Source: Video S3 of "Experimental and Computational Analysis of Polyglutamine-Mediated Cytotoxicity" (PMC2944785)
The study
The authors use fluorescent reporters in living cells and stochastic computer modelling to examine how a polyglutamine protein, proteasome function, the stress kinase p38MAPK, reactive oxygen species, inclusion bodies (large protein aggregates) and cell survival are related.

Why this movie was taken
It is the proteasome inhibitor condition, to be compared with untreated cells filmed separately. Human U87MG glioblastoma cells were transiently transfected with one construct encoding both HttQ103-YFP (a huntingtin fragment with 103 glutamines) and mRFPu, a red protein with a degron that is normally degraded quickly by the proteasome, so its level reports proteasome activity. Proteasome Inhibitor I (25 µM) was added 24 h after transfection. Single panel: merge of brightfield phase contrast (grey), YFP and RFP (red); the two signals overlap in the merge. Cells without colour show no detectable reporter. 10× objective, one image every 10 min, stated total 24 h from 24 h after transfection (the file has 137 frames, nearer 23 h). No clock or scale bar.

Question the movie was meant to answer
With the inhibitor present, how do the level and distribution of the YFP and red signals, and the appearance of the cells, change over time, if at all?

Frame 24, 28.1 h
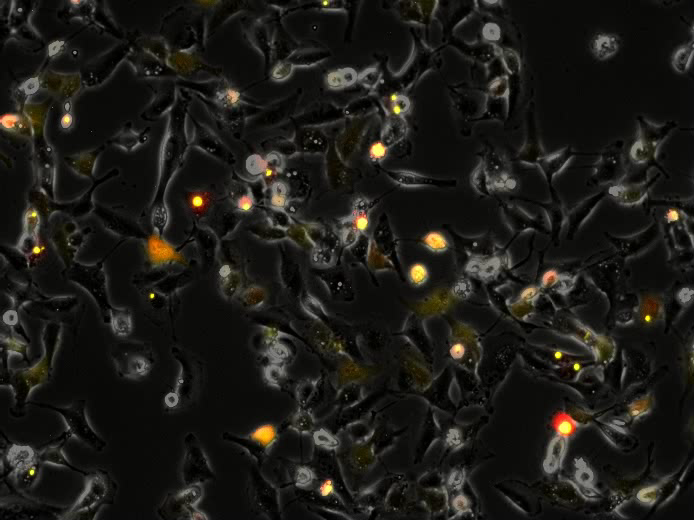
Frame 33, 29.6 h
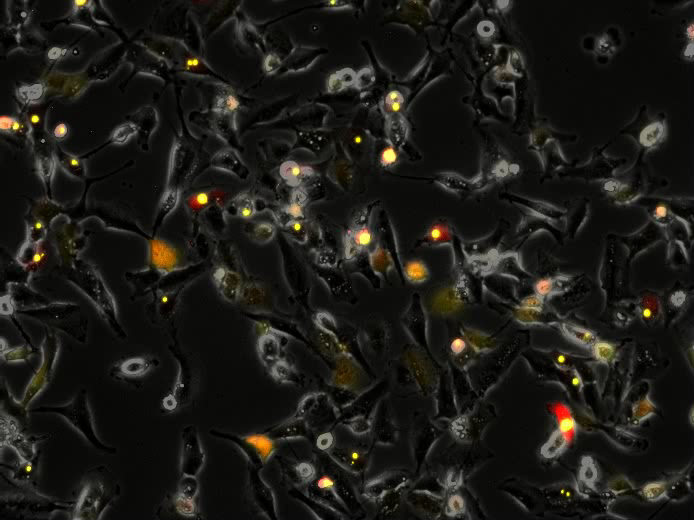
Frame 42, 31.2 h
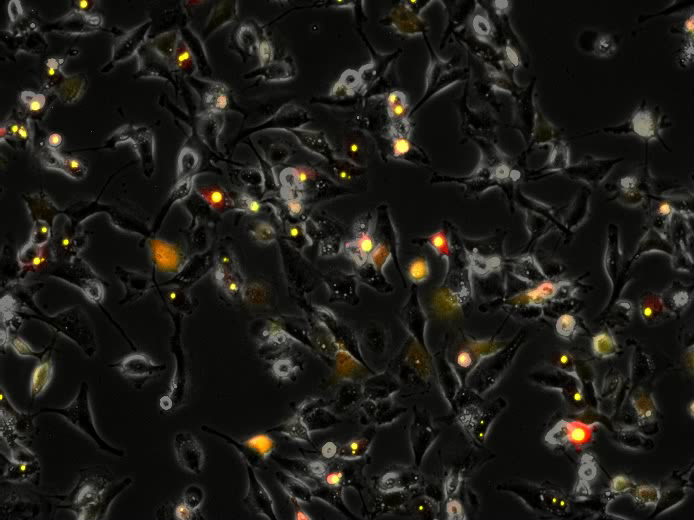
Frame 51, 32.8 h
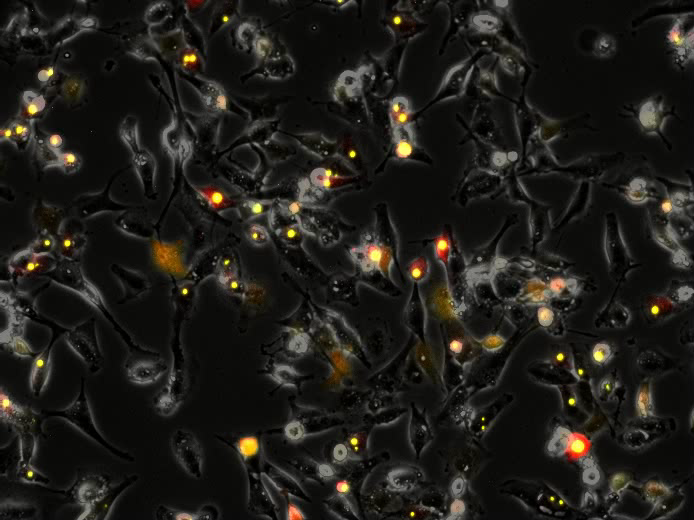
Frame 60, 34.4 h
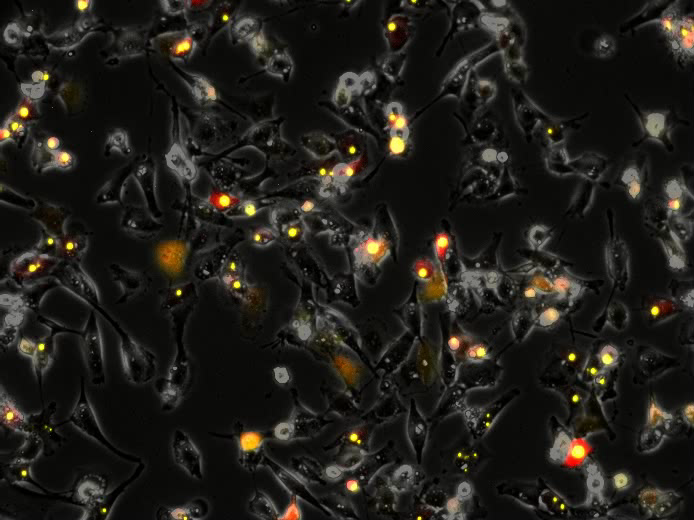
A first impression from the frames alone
The burst of inclusion formation comes before the field-wide mRFPu rise. At least six cells convert between about 28.6 and 29.6 h, mostly dim ones. The count and area of mRFPu-rich bodies rise mainly between about 30 and 34.5 h, most steeply after 32.8 h. If visible mRFPu build-up reported the proteasome failure that triggers nucleation, it should come first, as it does in a few single cells. Inference: nucleation may respond to a small early loss of proteasome or chaperone capacity, or aggregates may themselves worsen degradation. Trivial alternatives are slow mRFP maturation and a display threshold that hides early accumulation.

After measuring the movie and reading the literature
Inclusions seem to precede the red proteasome signal
In one field of inhibitor-treated cells the number of protein clumps rises about two hours before the total red proteasome-reporter signal, but cell by cell the order flips with how faint a red signal is counted, so the movie does not show that clumps come before proteasome failure.

The tests this claim most needs cannot be run here: raw camera traces, a same-plate vehicle control and expression-matched cells. The burst test was run and failed.

The reader noticed that inclusions appear in many dim cells before the field turns red. If the red degron reporter shows when the proteasome fails, that order would argue against failure triggering inclusions.

I used Video S4, the same field without brightfield, with mRFPu as red minus green. The field order is visible: foci reach half of their early rise at 29.8 h, total mRFPu at 32.0 h. The interval on that 2.2 h lag is -0.2 to 3.5 h, and limiting the weight of bright cells gives about 1.5 h. The densest hour holds 9 of 42 clean conversions, no more than a constant rate gives (p = 0.39), although a burst of about six extra events could be missed. What remains is a broad hump from about 28 to 34 h.

Aligning each cell on its own conversion changes the meaning. Counting only clear red (floor 4), red comes first in 12 of 40 cells; counting faint red (floor 0.5), in 29 of the same 40. At floor 2, red is first in 8 of 10 bright cells but 1 of the 14 dimmest, and lag follows brightness (rho -0.75, 33 cells). This movie's display removes faint red that the untreated movie keeps, and raising the floor on untreated cells cuts their red-first records from 29 to 9 of 30.

The simplest account is that a concentrated yellow focus becomes visible in cells too dim for their diffuse red protein to register, which then accumulates for hours under inhibitor. That the order depends on threshold and brightness is seen; hidden early red in the dimmest cells is inferred.

Some results point the other way. Six of the 14 dimmest cells remain inclusion-first at the lowest floor, and red rises more across conversion than before it (0.79 against 0.16). Treated cells reach half-rise later than untreated ones. These allow, but do not show, a true reversal in low expressors or aggregates worsening degradation; other movies hold almost no such dim cells.

The other conditions do not repeat the field lag (0 of 3). The paper states that mRFPu precedes inclusions, from one cell per condition, and plots inclusion percentage and average mRFPu separately. Related work reports both orders. Overall: a weak field pattern in one movie, whose causal reading is not supported.

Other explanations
R1, slow reporter build-up and red maturation under inhibitor (about 50%, compatible with the best explanation). For: mRFPu keeps rising to the end, as in the paper's PI cell. Against: 8/10 bright cells show red before conversion (floor 2). Maturation not measurable here.
R2, aggregates themselves worsen degradation (about 10%). For: larger step across than before conversion in PI (0.79 versus 0.16, n=40) and in BSO cells. Against: in bright PI cells steps are equal (0.64 versus 0.74, n=10); untreated cells level off (before 1.7, after 0.8, n=30); a steady clock-driven rise gives half-rise at about +1 h by construction (inference).
R3, nucleation needs only a small early capacity loss (about 15%). For: 6/14 dimmest cells are inclusion-first even at floor 0.5. Against: cannot be told from the floor; chaperones not measured.
R4, YFP loss makes a cell look red-rich with no mRFPu change: seen in cells turning from orange to red; affects the reader's colour criterion. It does not explain the whole lag, since R-G still gives 2.2 h.
R5, one field, a few bright cells (about 40% that the field lag would not repeat): intervals include zero in most versions.

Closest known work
Nearest: PMC2944785 (opened): same data; claims mRFPu before IB from one cell per condition. Left as new here: only a methods caveat, that the order in this PI movie depends on brightness and threshold.
PMC3462393 (opened, passages): review; cites Mitra 2009 (UPS activity drops just before IBs, mRFPu, single neurons), Bennett 2005 (impairment before visible aggregates), Bence 2001 (reporter differences may reflect expression level). Different cells, no time-aligned inhibitor test. Primary papers not opened.
PMC3404089 (opened, passages): R6/2 brain; huntingtin aggregates before ubiquitination, so UPS involvement is placed after first aggregates. Same direction as the reader's inference; fixed tissue, no proteasome reporter.
PMC2662425 (opened, passages): GFPu does not accumulate in R6/2 neurons and is unrelated to inclusions.
Seven searches found no paper testing expression-dependent order under inhibitor; primary literature outside the open collection was not reachable.

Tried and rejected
Colour-ratio 'red-rich' area: rejected because YFP loss alone creates it; R-G on S4 used. Focus detection at threshold 30 counts split foci; clean births only were kept and viewed as strips; at least one of 33 (birth f62) is a tracking break of an older inclusion. Repeated frames: S3 frame differences never fall to zero. Saturation: R clips at 255 in inclusions; clipped and G>150 pixels masked per cell. Half-rise lag per cell: median +2.2 h in PI (16 of 20 positive) versus -1.3 h untreated (12 of 15 negative); this goes against my reading but is not expression-matched and carries about +1 h built in for a linear ramp. Expression-matched control: tried in S6 and S8, too few dim cells. Red flicker in S2 limits field timing there. Within-cell noise floor, raw channels, maturation and a vehicle control from the same plate could not be tested.

